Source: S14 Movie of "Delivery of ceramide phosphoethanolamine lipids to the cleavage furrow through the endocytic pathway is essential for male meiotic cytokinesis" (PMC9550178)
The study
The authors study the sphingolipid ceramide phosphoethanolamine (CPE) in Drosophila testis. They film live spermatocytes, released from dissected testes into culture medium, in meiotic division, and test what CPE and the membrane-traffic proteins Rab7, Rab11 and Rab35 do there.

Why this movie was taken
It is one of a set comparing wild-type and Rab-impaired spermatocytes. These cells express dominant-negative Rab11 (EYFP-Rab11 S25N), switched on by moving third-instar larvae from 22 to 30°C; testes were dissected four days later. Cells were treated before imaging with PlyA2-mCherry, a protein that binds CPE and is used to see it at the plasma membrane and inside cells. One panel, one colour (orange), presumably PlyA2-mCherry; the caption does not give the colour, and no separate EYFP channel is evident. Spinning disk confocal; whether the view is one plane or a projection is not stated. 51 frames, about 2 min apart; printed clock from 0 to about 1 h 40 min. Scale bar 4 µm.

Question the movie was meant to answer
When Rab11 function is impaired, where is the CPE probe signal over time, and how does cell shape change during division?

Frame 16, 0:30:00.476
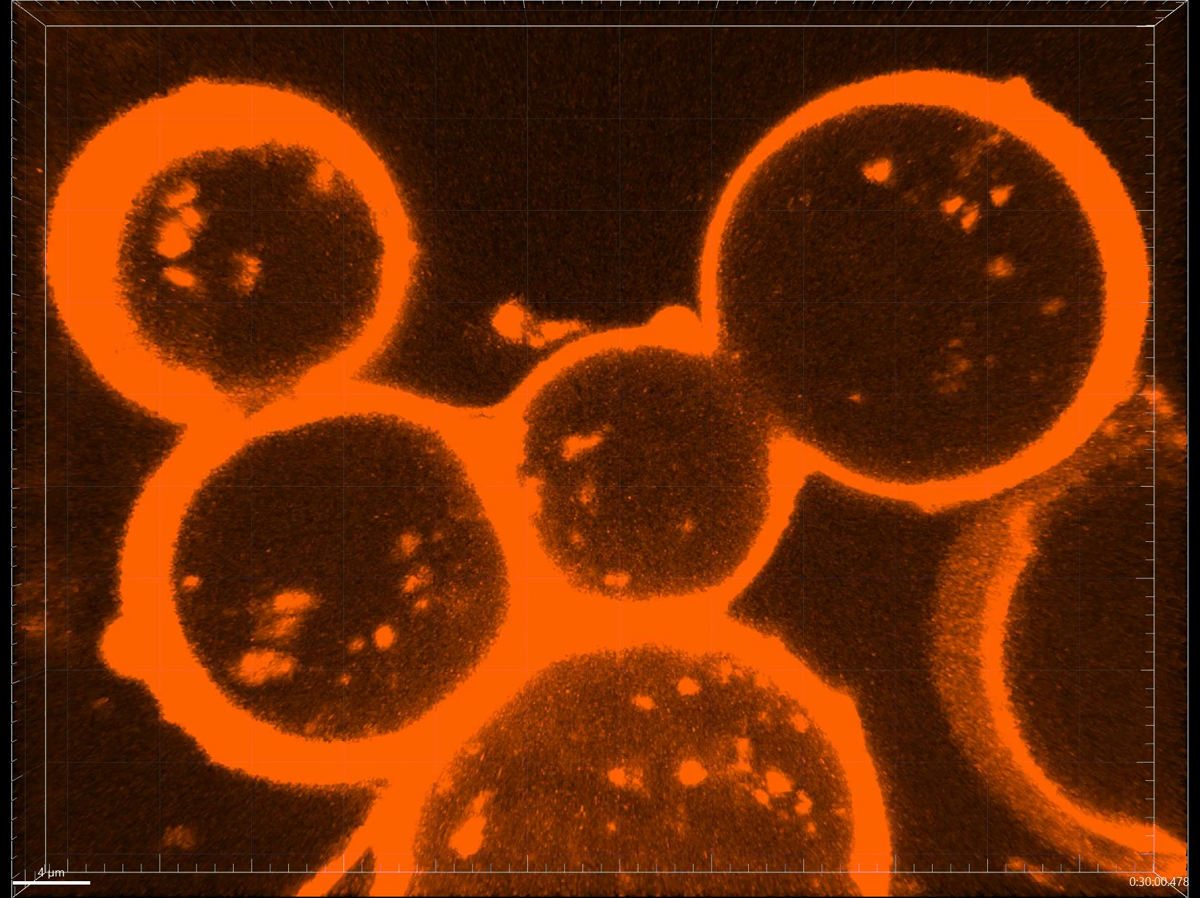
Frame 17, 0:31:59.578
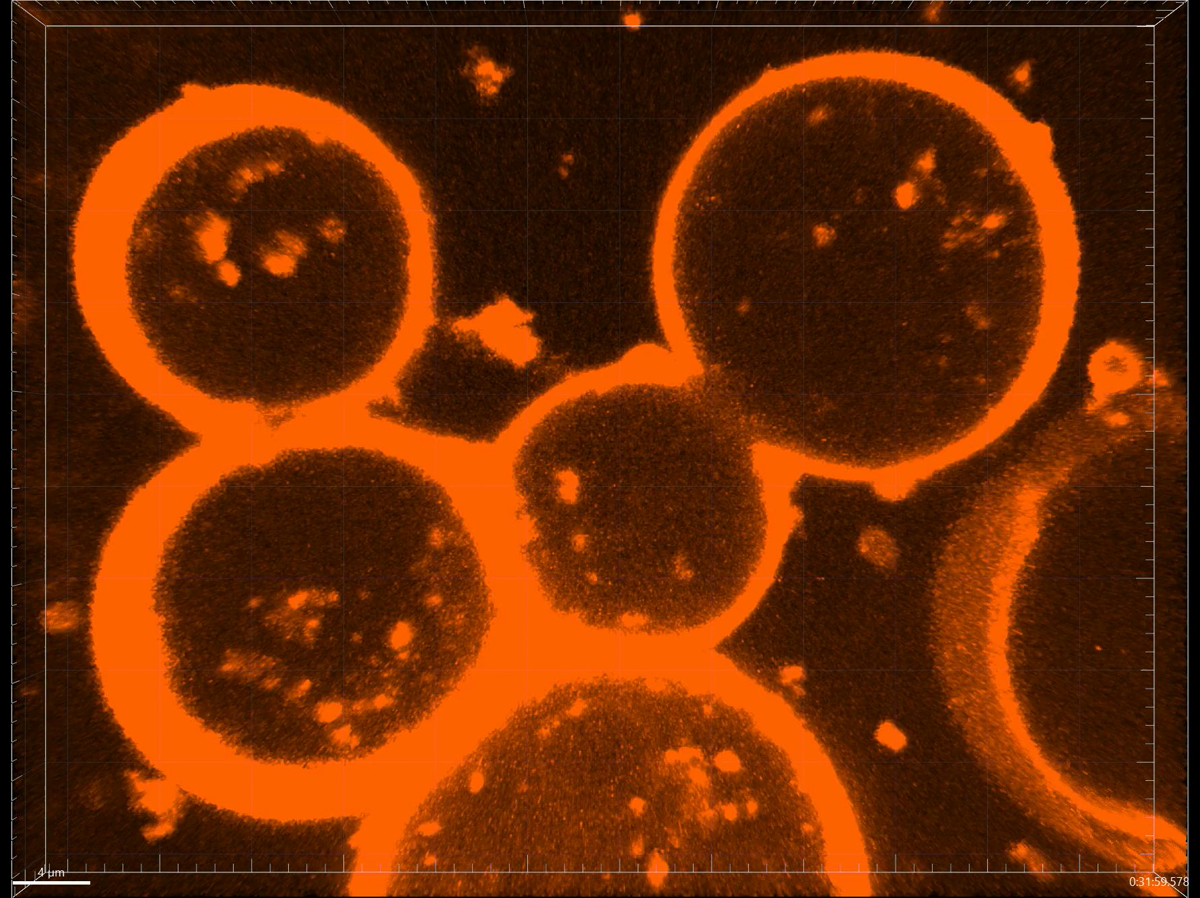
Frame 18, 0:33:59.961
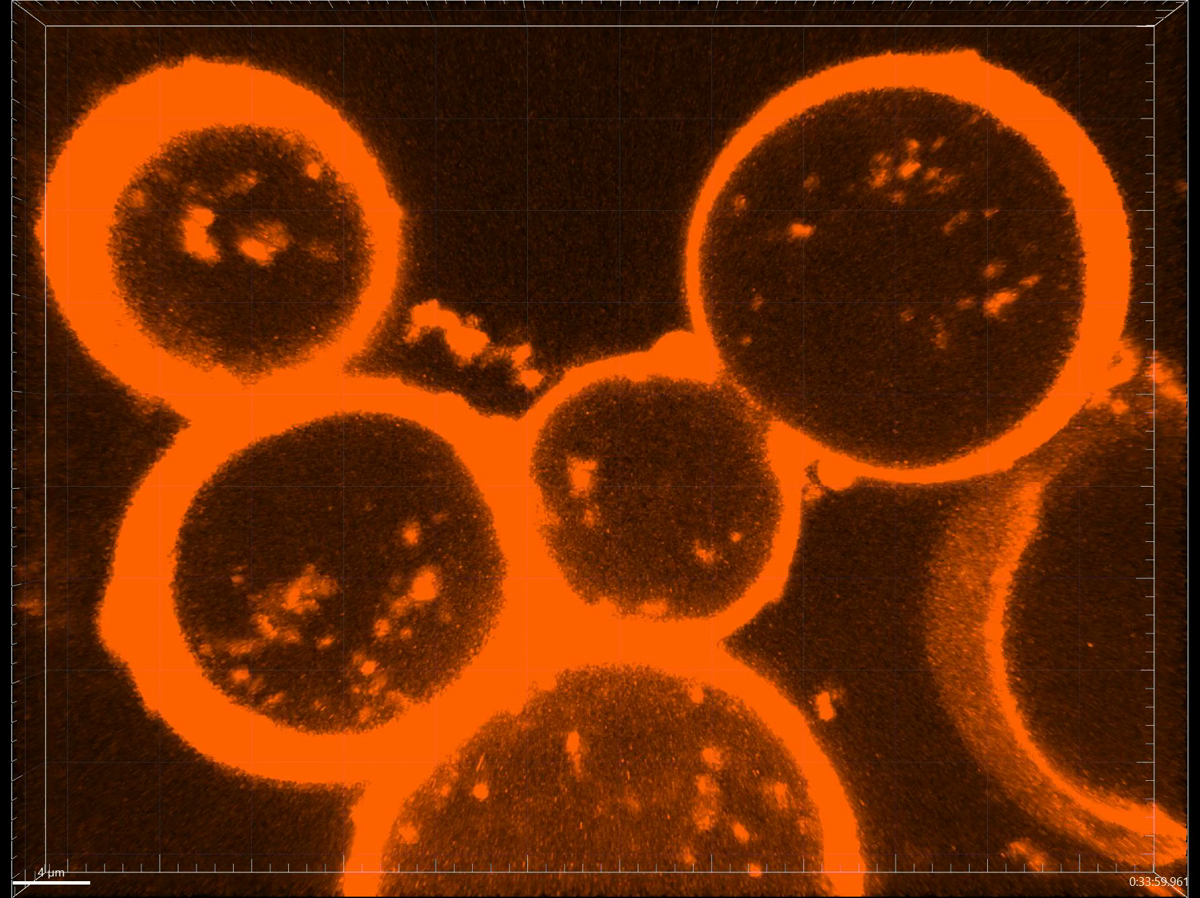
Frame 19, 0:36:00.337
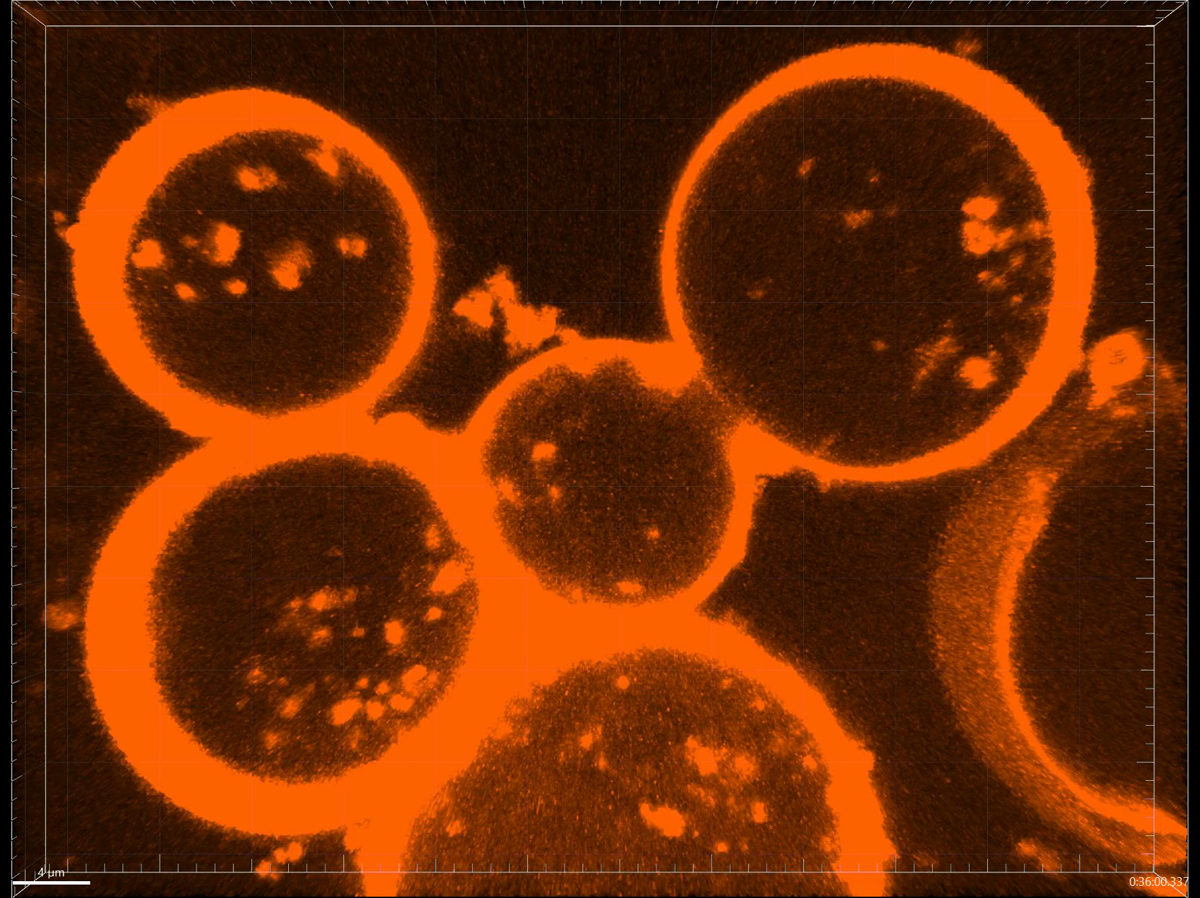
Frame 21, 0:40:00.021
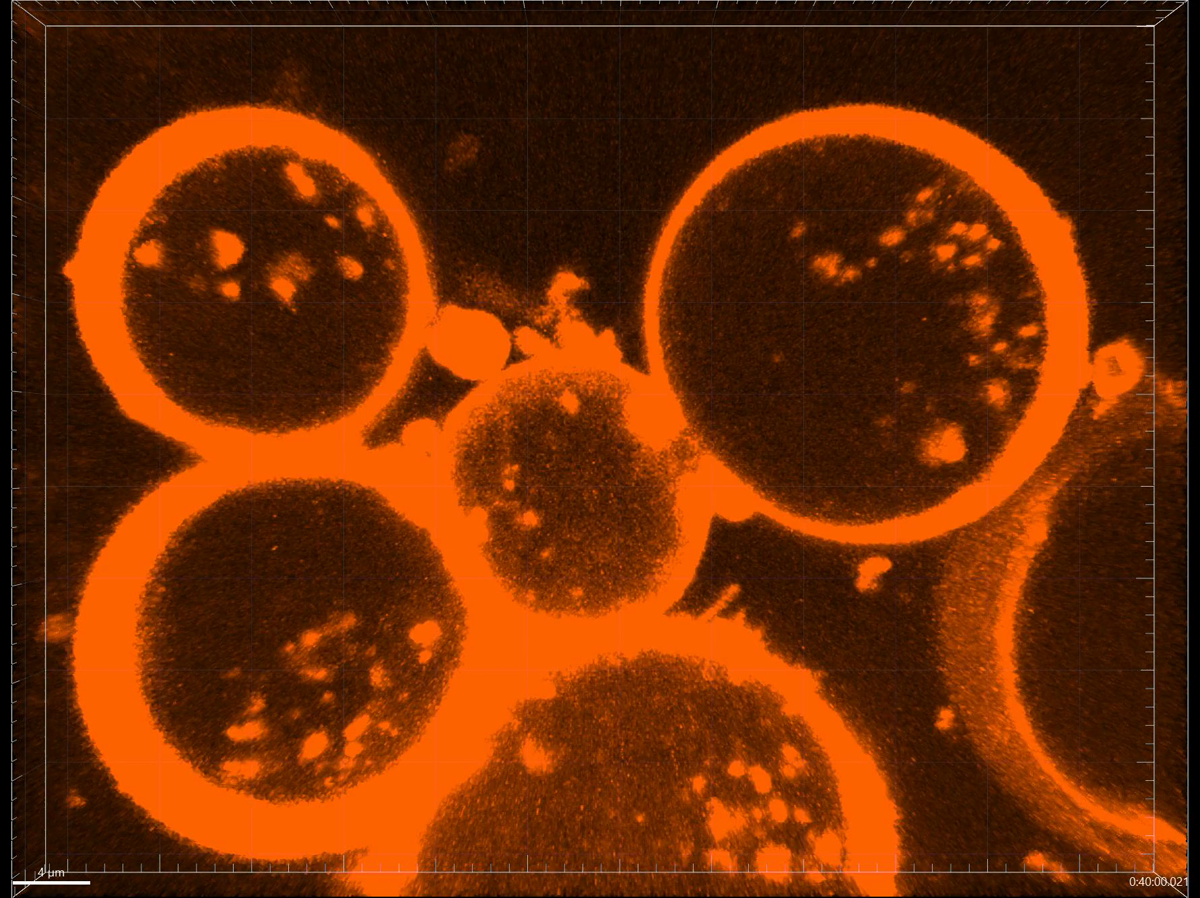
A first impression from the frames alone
A furrow that looked closed for about an hour reopens and the daughters merge. From 30 to 88 min a PlyA2-mCherry-positive boundary separates the left daughters. Between 88 and 90 min it gives way to a gap about 5-6 µm wide. The gap widens, the pair shortens from about 38 to 26 µm, and one nearly round cell remains at 100 min. The shortening supports real regression over a focus change alone. Inference: constriction is largely independent of Rab11, while conversion of the ring into a stable ring canal needs it. The trigger is unexplained. One guess is a cell-cycle step, such as approach to meiosis II, that remodels the cortex; another is slow loss of ring-membrane anchors. The upper daughter was tilted or out of focus for much of the hour, so an open bridge may have been hidden.

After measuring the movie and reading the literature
Divided sperm-precursor cells re-merge after unequal waits
In one movie of fly sperm-precursor cells with impaired Rab11, a division that looked finished for about an hour came undone within minutes, and a neighbouring cell that began dividing at the same time had already come undone half an hour earlier.

Untested first: the movie has no ring, spindle or nuclear marker, no bleaching test and no stack I could open, so bridge structure, trigger and cause are inferred.

Two spermatocytes divide at the centre of this Rab11 dominant-negative movie, and 2 of 2 tracked divisions come undone. In the left cell the interiors are linked until 28 min, separated by an unbroken, nearly saturated boundary in 30 of 30 frames from 30 to 88 min, and linked again from 90 min. The pair then rounds up within ten minutes. The final interior, 301 um2, exceeds anything either daughter showed and approaches the mother's 342 um2, so this is not one daughter slipping out of view. Outer diameters agree (25.3 um final, 25.1 um mother), but that test is weak because the lower daughter's outer fit alone reached 24.9 um. The first gap is 0-2.6 um by threshold, not 5-6 um.

'Closed' needs care. Ring canals are normal here, the label is saturated, the boundary dipped slightly before opening, and the upper daughter moved in depth. A bridge of a micron or two would be invisible. A narrow bridge giving way is likelier than a wall breaking.

The reader missed the neighbour. Its neck was narrowest at 38-46 min, never clearly sealed, and was wide open at 56 min, about 34 min before the left cell. In the rab35 movie 3 of 3 pairs followed by eye also reopen, at about 30-34, 44-46 and 66-70 min. Regression was not seen in wild type, two tagged controls or a rab7 mutant, but these were followed for at most about an hour after closure, so they do not exclude failure as late as the left cell's.

Constriction followed by late instability is supported. A shared cell-cycle trigger is disfavoured by five pairs, not excluded. Specificity to Rab11 is not shown: rab35 cells fail similarly, although their CPE vesicles reach the furrow while those of Rab11 DN cells do not (S9M). That vesicle arrival is not sufficient is an inference from few cells.

The source paper already reports regression after complete ingression in this movie and offers membrane instability as the reason, and counts multinucleate spermatids (S8). COPII-depleted spermatocytes revert after partial ingression (PMC11050551). What is left is timing: unequal delays between neighbours and a rab35 parallel, from two movies. I did not open S10 (rab35). A timed count with ring and nuclear markers would settle it.

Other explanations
1. Focus change only, 0.03. For: depth drift. Against: final interior 301 um2 exceeds either daughter's, and a continuous change from two-lobed to round over 10 min. 2. A wide bridge open all along, out of view, 0.2. For: saturation, depth drift, dip to 241 before opening, and the right neck was never clearly sealed. Against: left boundary unbroken in 30 of 30 frames despite jitter. 3. Meiosis II approach as trigger, 0.2. For: the left cell is late. Against: the neighbour opened about 34 min earlier and rab35 pairs at scattered times; but no stage marker, so not excluded. 4. Light, culture or probe damage, 0.15. For: S14 cells look heavily labelled. Against: 2 of 2 clear wild-type pairs held to 108 min; display gain and light dose not comparable. 5. Re-fusion of two fully separated cells, 0.03: no evidence.

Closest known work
Nearest: PMC9550178 (opened), same movie, same regression; left over are only the times and their scatter. Next: PMC11050551 (opened): in Sar1/COPII-depleted fly spermatocytes ingression stops part-way (31 min) and reverts (by 47-56 min), the ring coming off the membrane; it also cites reversion in cells lacking Rab11. Differs: partial ingression and no hour-long closed look. PMC12395799 (opened): Rab11/Rab35 loss in HeLa, multinucleation counts, no matching time course found. PMC4006750 (opened): GOLPH3 needed for Rab11 at the equator; no regression passage found. PMC8870657 (opened): review of spermatocyte cytokinesis genes. Giansanti 2007 and Dyer 2007 seen as citations only, so earlier timing data there cannot be excluded.

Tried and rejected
First interior segmentation filled every hole and returned nothing; redone. Circle fits at frames 16 and 18 failed, and the right-cell fit at frame 40 (28.1 um) is poor; discarded. Path values after frame 48 (244-252) come from a misplaced seed point; not used. Bottleneck widths are capped near 8.2 um. The volume balance from outer diameters was my main argument at first; it is demoted because the lower daughter's fit alone reached 24.9 um. S15 necks were not measured. Searches for a rab35 male-meiosis time course found none, which is not proof of absence.

